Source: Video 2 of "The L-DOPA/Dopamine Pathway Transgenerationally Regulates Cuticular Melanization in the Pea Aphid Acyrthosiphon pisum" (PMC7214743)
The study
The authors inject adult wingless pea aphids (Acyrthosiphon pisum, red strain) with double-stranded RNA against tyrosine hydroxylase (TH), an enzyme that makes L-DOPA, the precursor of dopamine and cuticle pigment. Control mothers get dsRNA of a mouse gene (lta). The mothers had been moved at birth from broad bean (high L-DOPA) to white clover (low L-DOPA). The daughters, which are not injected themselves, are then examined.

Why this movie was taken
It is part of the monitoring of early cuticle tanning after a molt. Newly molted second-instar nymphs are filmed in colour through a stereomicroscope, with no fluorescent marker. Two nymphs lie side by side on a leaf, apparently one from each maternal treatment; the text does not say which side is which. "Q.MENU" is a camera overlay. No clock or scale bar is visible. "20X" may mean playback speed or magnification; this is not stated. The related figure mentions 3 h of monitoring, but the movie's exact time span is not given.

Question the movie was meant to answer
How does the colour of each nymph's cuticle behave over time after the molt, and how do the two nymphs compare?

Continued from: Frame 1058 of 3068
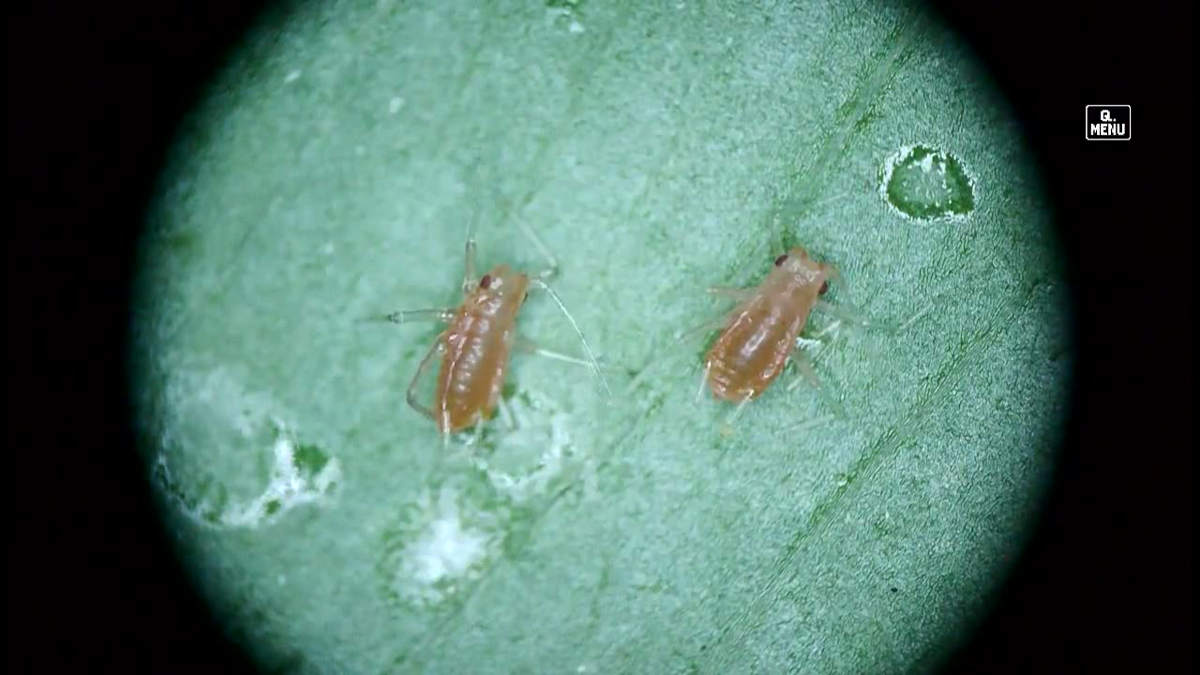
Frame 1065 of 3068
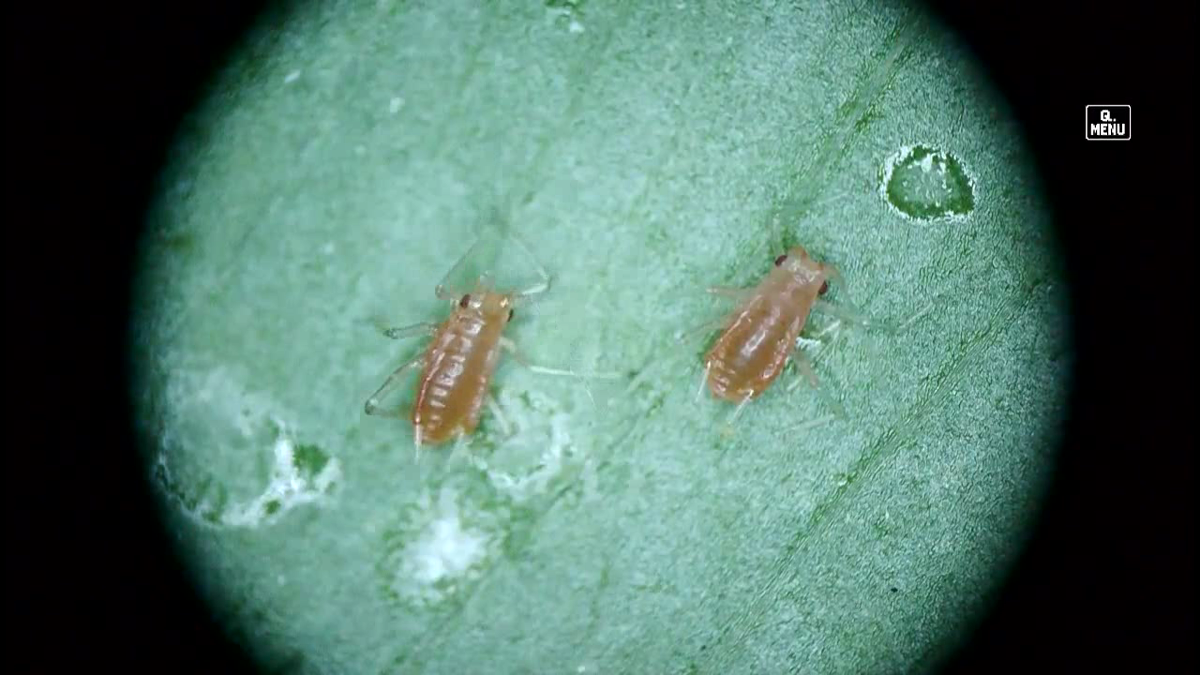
The left nymph abruptly rocks backward over planted feet, ending the pivot around a still head that I had read as compatible with stylet contact. Its head retreats by more than a tenth of a body length early in the interval, its abdomen shifts back and away from its neighbour, and then it holds still. The foot of the middle leg facing the neighbour stays in place while the outer middle leg folds and the outer hind knee swings outward, so leg muscles are probably pulling the trunk back. That much head travel makes anchored stylets unlikely at this moment.

The trailing antenna lifts out of view. The outer foreleg now bends at a knee and mirrors the opposite foreleg. The two pale rear processes travel with the abdomen, again favouring cornicles.

This move is a natural test of the darker joints. The outer middle and hind legs change angle sharply, yet both knees remain dark while the shafts between look translucent. Local pigment therefore explains the knees better than posture, although the interval is far too short to show tanning advancing. The right nymph is unchanged.

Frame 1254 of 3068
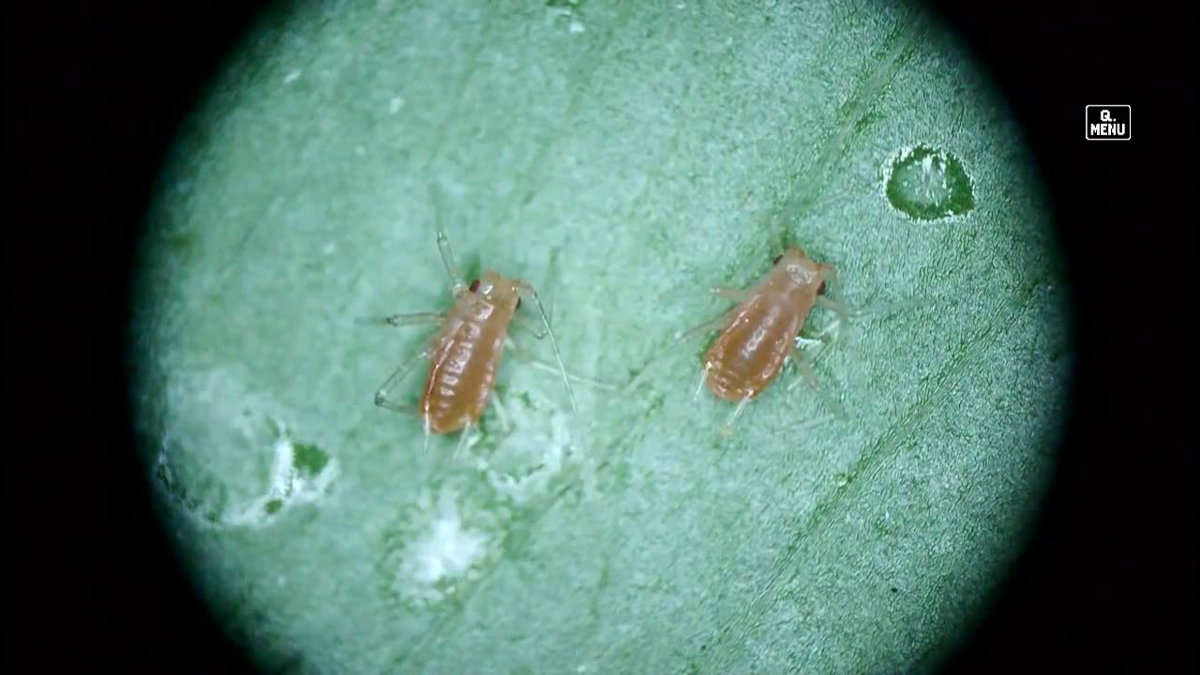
The left nymph recovers most of the ground it lost by backing up, then returns to a quiet stance as its leg joints darken further. Early on, after a short spell in the backed-up position, its head and abdomen move forward together by roughly a tenth of a body length while the foreleg away from its neighbour is set ahead. Leg muscles are therefore probably repositioning the whole trunk, which again argues against anchored stylets during the move. Afterward the body barely drifts. The elbowed limb beside the neighbour-facing eye is the foreleg, its femur angled back to a knee and its outer part pointing forward; later a separate long fine line resolves beside it, the antenna swept back along the body. This repeated move-then-settle pattern fits a pause before probing or simple rest, but the mouthparts remain hidden.

The right nymph keeps its abdomen in place but turns or tilts its head, partly hiding one eye.

Both outer knees of the left nymph are now over a third darker than the leaf, and the elbowed foreleg also looks darker at its knee and beyond. The leg shafts near the body and both heads remain light, and the right nymph's visible hind leg stays pale. Quinone tanning is probably advancing in the left nymph's joints, but the treatments remain unidentified.

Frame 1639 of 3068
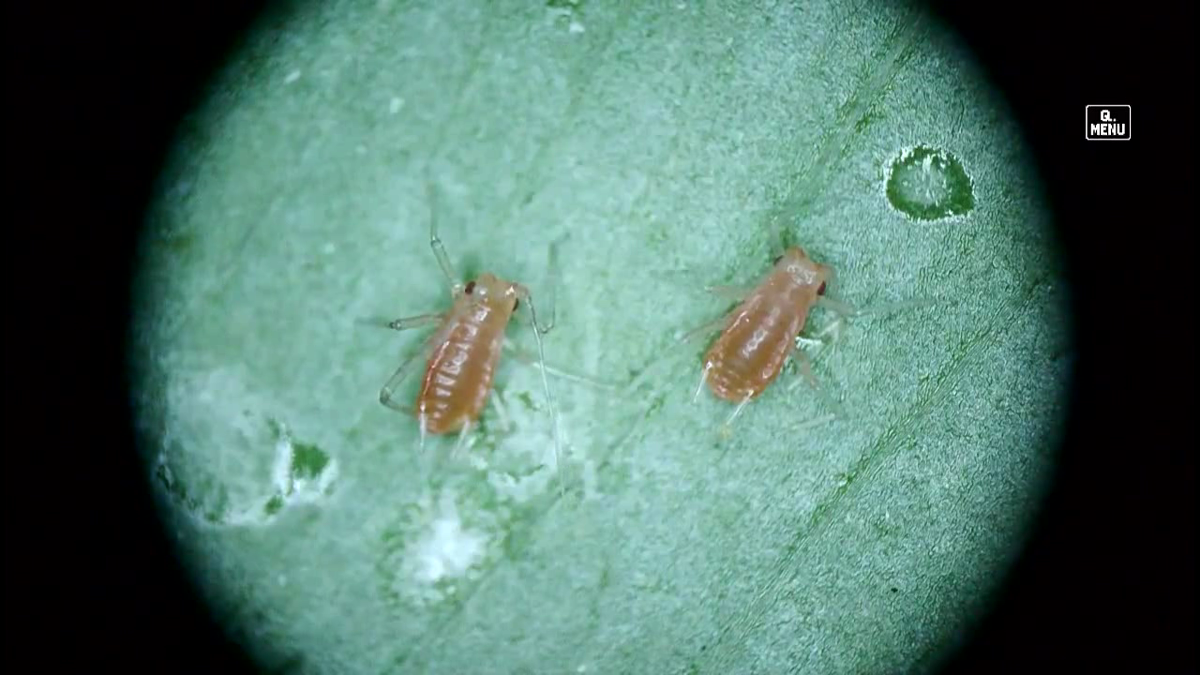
The left nymph now enters its longest quiet stance so far, and its joints keep tanning while it stands. Both outer knees deepen to about 40-45% darker than the leaf with the legs in almost unchanged positions, so quinone pigment is probably still being laid down there. The elbowed foreleg also has a dark knee and a dark far end. The femurs and both heads stay light, so the change is local.

The stillness fits resting or sustained probing better than its earlier stops. Its head and feet stay almost fixed and its trunk only eases a few hundredths of a body length away from its neighbour. One antenna stays swept back, but its shaft gradually draws closer to the body. In pea aphids generally, stillness with antennae held back often accompanies stylet penetration; here the mouthparts remain hidden, so feeding is still a guess.

The pale rear processes remain in place on the nearly still abdomen, compatible with cornicles, and no secretion is visible. The right nymph also holds its position, and its visible hind leg remains pale. About halfway through the movie the left nymph looks further tanned than the right; molt timing or treatment could cause this, and without a clock it cannot be turned into a rate.

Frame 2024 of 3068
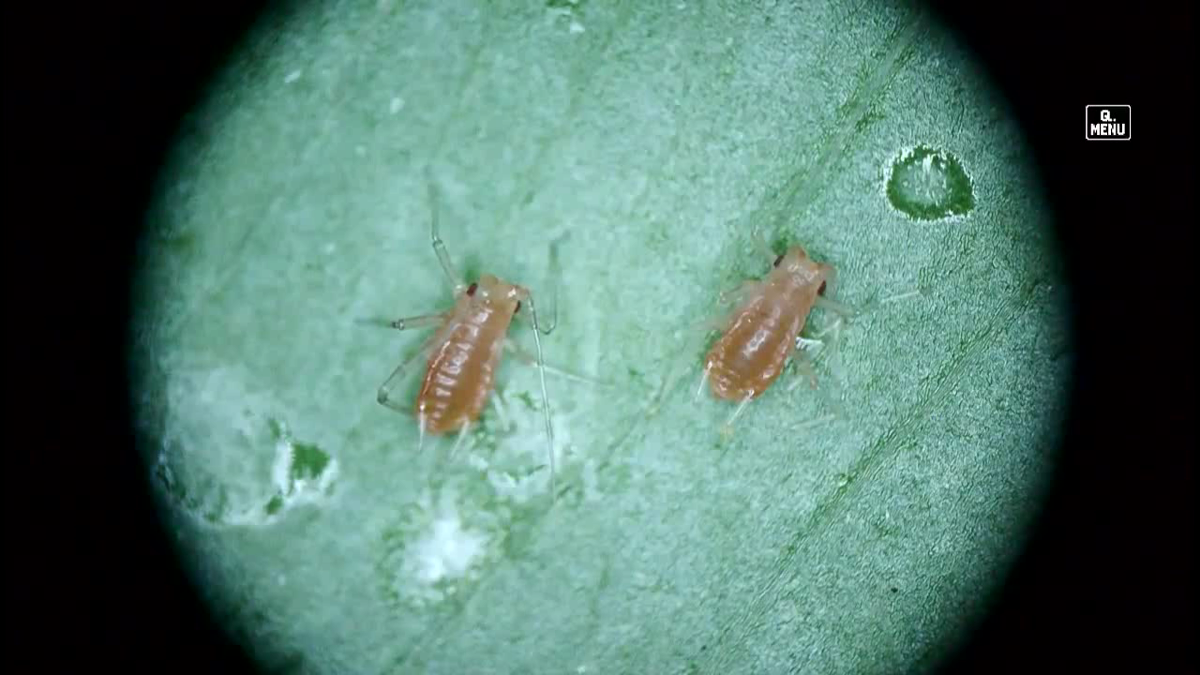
The left nymph extends its quiet stance, while the right nymph goes through a spell of small, reversible adjustments and then settles too. The left head and feet stay almost fixed, and its swept-back antenna shifts only slightly toward the body. Such prolonged stillness makes rest or sustained probing the leading explanations, but the hidden mouthparts cannot separate them.

The right nymph keeps its feet roughly in place but, early in the interval, reaches its head forward by about a tenth of a body length and turns it repeatedly, bringing the eye nearer its neighbour in and out of view. Its pale rear processes fade late in this spell and return as the body draws back and steadies. A tilt of the trunk would explain this, strengthening the case that they are cornicles fixed to the abdomen. A slender appendage on its outer side becomes distinct during the adjustment and remains extended, perhaps an antenna.

The left nymph's knees stay dark and deepen only slightly, so joint tanning has probably slowed. The head and femurs remain light. The right nymph's visible hind leg stays pale even after it moved, so the contrast between the two persists, with its cause unknown.

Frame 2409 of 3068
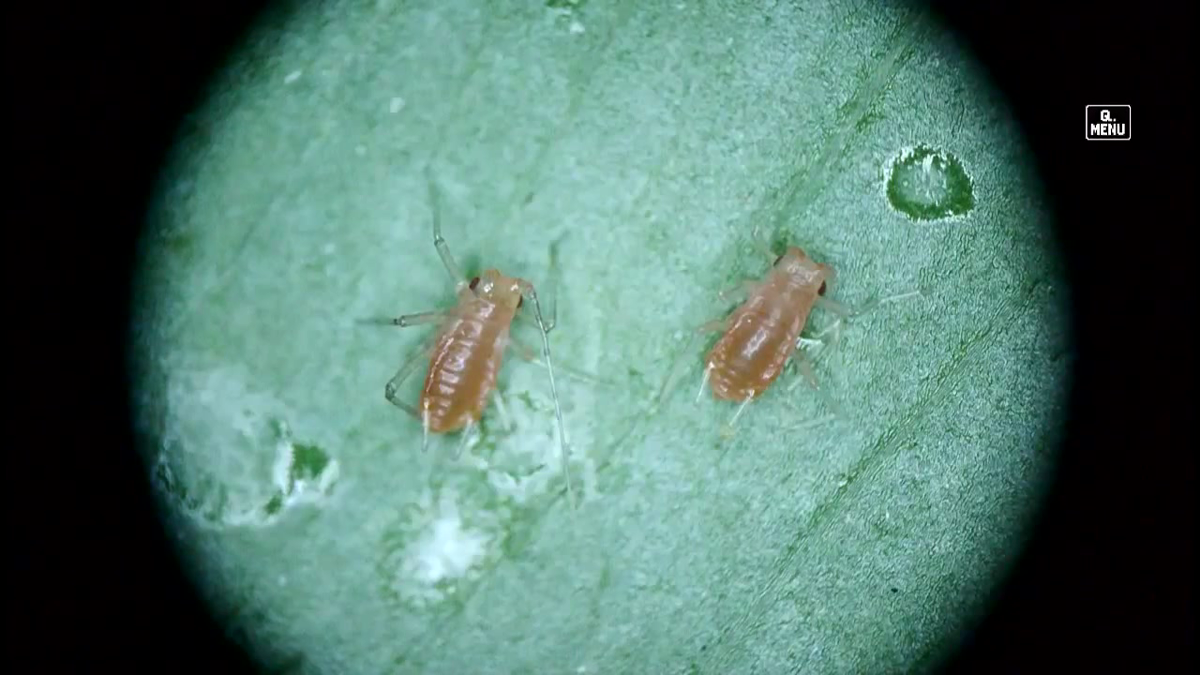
The left nymph continues its long quiet stance while its appendages tan a little further. The outer knees deepen slowly to nearly half as bright again below the leaf, and the hind leg beyond the knee looks grey. Dark bands now stand out at joints of the swept-back antenna, so pigment is probably gathering at joints there too. Because the legs are almost still, posture alone is an unlikely explanation, although the hind knee drifts slightly inward.

Its feet stay planted while its head and trunk ease forward by a few hundredths of a body length, and the top of the head comes more into view, so it is probably shifting its weight or tilting its body rather than walking. The swept-back antenna opens slightly away from the body but stays in the held-back posture. Such a small head movement could occur with stylets in place or at rest, so feeding remains a guess. The right nymph holds its position almost unchanged.

Both heads remain light, and the left femurs are still translucent near the body. The right nymph's visible hind leg shows no matching change. The two therefore differ in joint tanning, but nothing here links that difference to maternal TH silencing.

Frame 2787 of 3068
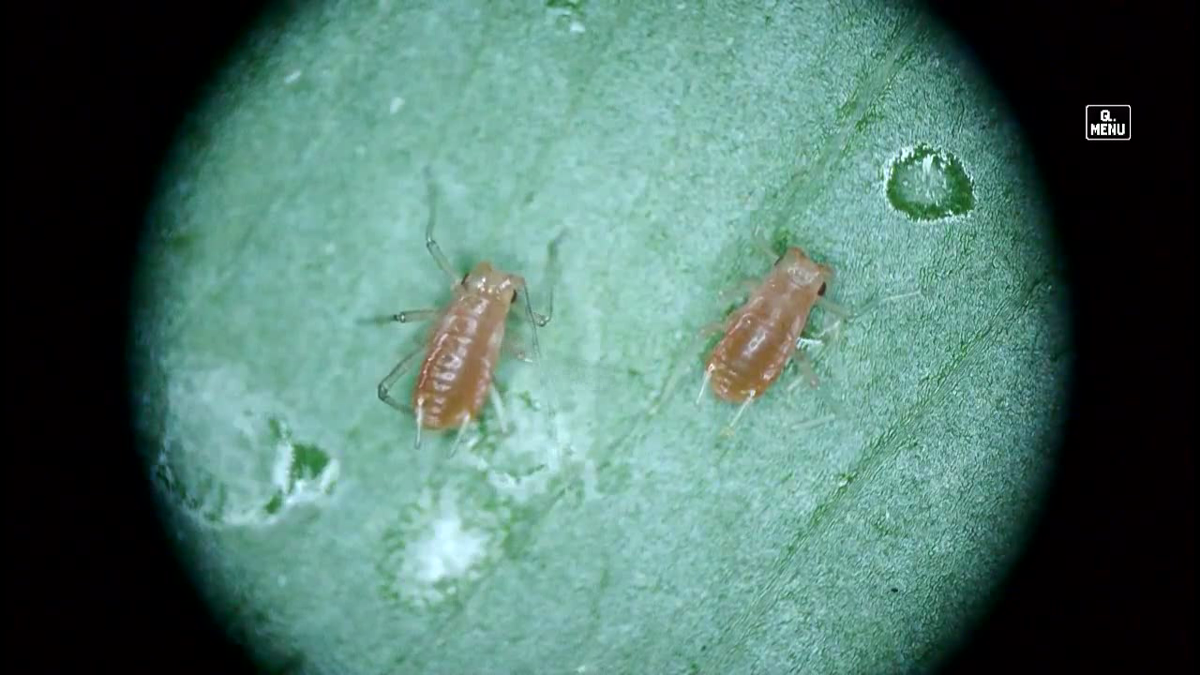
The left nymph keeps up its long rest or possible probe for most of the interval, then breaks it with a small, abrupt shift of the whole body. Late on, its head moves slightly forward and away from its neighbour by under a tenth of a body length. The abdomen moves with it while the feet stay almost fixed, so leg muscles are probably moving the trunk over planted feet. The outer part of its swept-back antenna drops from view at the same moment, probably lifting or swinging. Earlier adjustments paired these same events. The shift makes firm stylet anchoring less likely now, but does not rule out earlier probing. The pale rear processes move with the abdomen, again favouring cornicles. The right nymph stays still.

The left nymph's knees reach their darkest so far, nearly half the brightness of the leaf, and its antennal joints stay banded. This is the end of a slow deepening through the long stillness, so pigment explains it better than posture. The right nymph's visible hind leg stays pale over the same period, although several of its legs are tucked in. The left nymph is probably further along in tanning, but a treatment effect remains unproven.

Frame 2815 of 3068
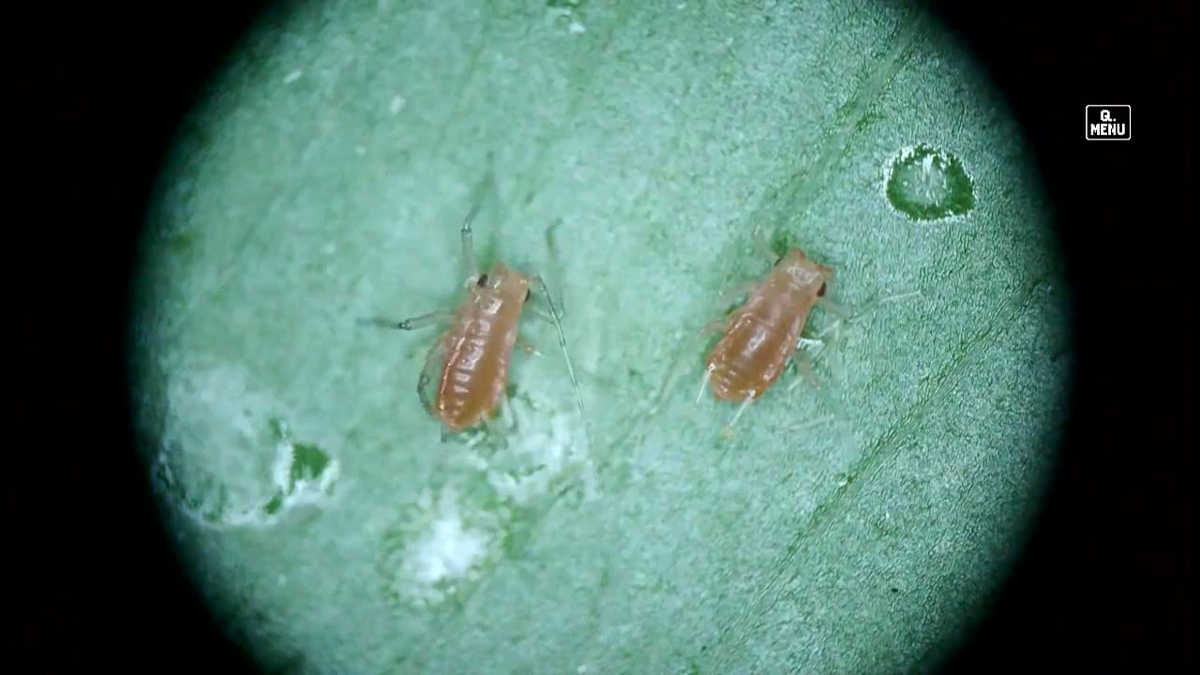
The left nymph goes beyond rocking over planted feet and now takes steps, so its long rest or possible probe is probably over. Its abdomen first swings toward its neighbour and its head moves slightly forward. The outer hind leg then opens wide, and the outer foreleg is lifted and set down ahead of the head, which turns toward the neighbour and drops back a little. Finally the hind leg folds against the abdomen. Moving head and limbs together makes anchored stylets unlikely. The antenna facing the neighbour briefly seems to flick sideways, then settles in a long line swept back along the body.

The pale rear processes are visible as the turn begins, vanish at its height, and one shows again briefly. A body tilt hides and reveals fixed cornicles in this way.

The hind femur looks glassy when open and greyer when folded, so posture and lighting do change the shade of the shaft. The hind knee and outer middle knee nevertheless stay dark in the open pose, as expected if pigment lies in the joints. The right nymph stays still and its visible legs remain pale; treatment remains unidentified.

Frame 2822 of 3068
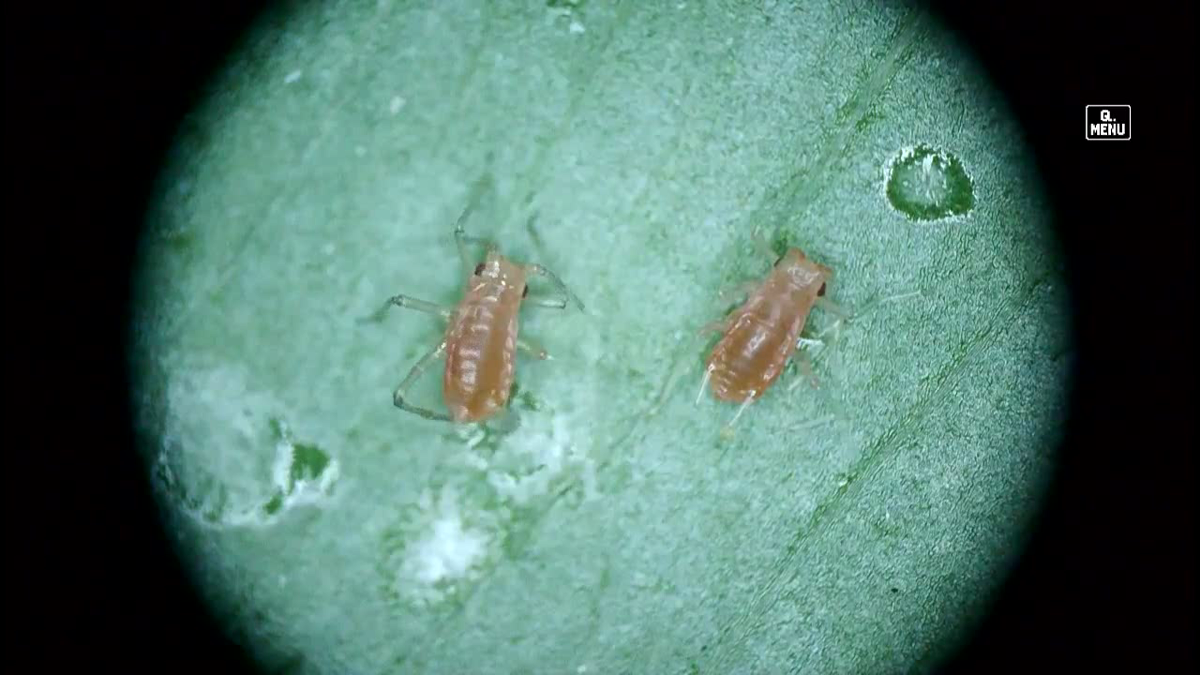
The left nymph follows its brief stepping with another quick forward shift over planted feet, rather than walking away. Its head advances by roughly an eighth of a body length and its abdomen swings toward its neighbour, then the body holds still. The feet of the outer foreleg and outer middle leg stay nearly in place while the middle knee moves forward and the outer hind leg opens, so leg muscles are probably pulling the trunk forward and realigning it. That much head travel again argues against anchored stylets during the move.

The long swept-back antenna drops from view beyond its base, probably lifting or swinging out of focus, as in earlier shifts. A slender appendage now crosses in front of the head and could be the other antenna.

The opened hind leg is translucent near the body but dark at the knee and grey beyond it. The interval is too brief to show tanning advancing, but this pattern survives the change of pose, so it probably reports pigment already laid down. The right nymph stays still with pale visible legs; the treatments cannot be assigned.

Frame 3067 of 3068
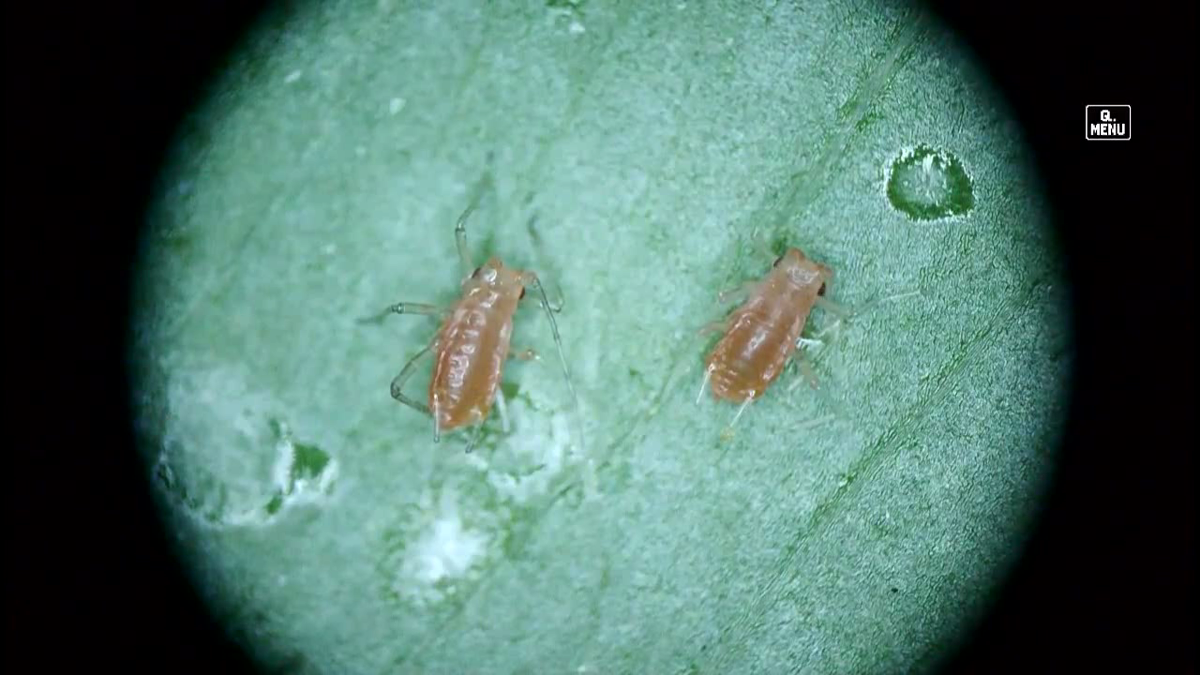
The left nymph makes one last adjustment, then returns to a quiet stance that lasts to the end of the movie. Early on, its head draws back slightly and its abdomen swings away from its neighbour over nearly fixed feet, so leg muscles are probably realigning the trunk. The antenna beside its neighbour reappears as a long swept-back line with dark joints and stays there, compatible with rest or renewed probing, though the mouthparts remain hidden. Paired pale processes reappear at the two sides of the rear abdomen, favouring cornicles; a greyer tip between them is probably a hind foot.

The right nymph stays still. The left nymph's knees and outer leg segments remain clearly dark in this new pose, somewhat less so than before it moved, which shows how much posture and lighting contribute. They are still roughly 35-45% darker than the leaf, whereas the right nymph's visible hind leg is as pale as at the start. The left nymph has therefore probably tanned in its leg and antennal joints, while both heads and trunks have not darkened appreciably. Maternal treatment, a difference in molt timing or individual variation could explain the contrast; with treatments unidentified here, it cannot show an effect of maternal TH silencing.

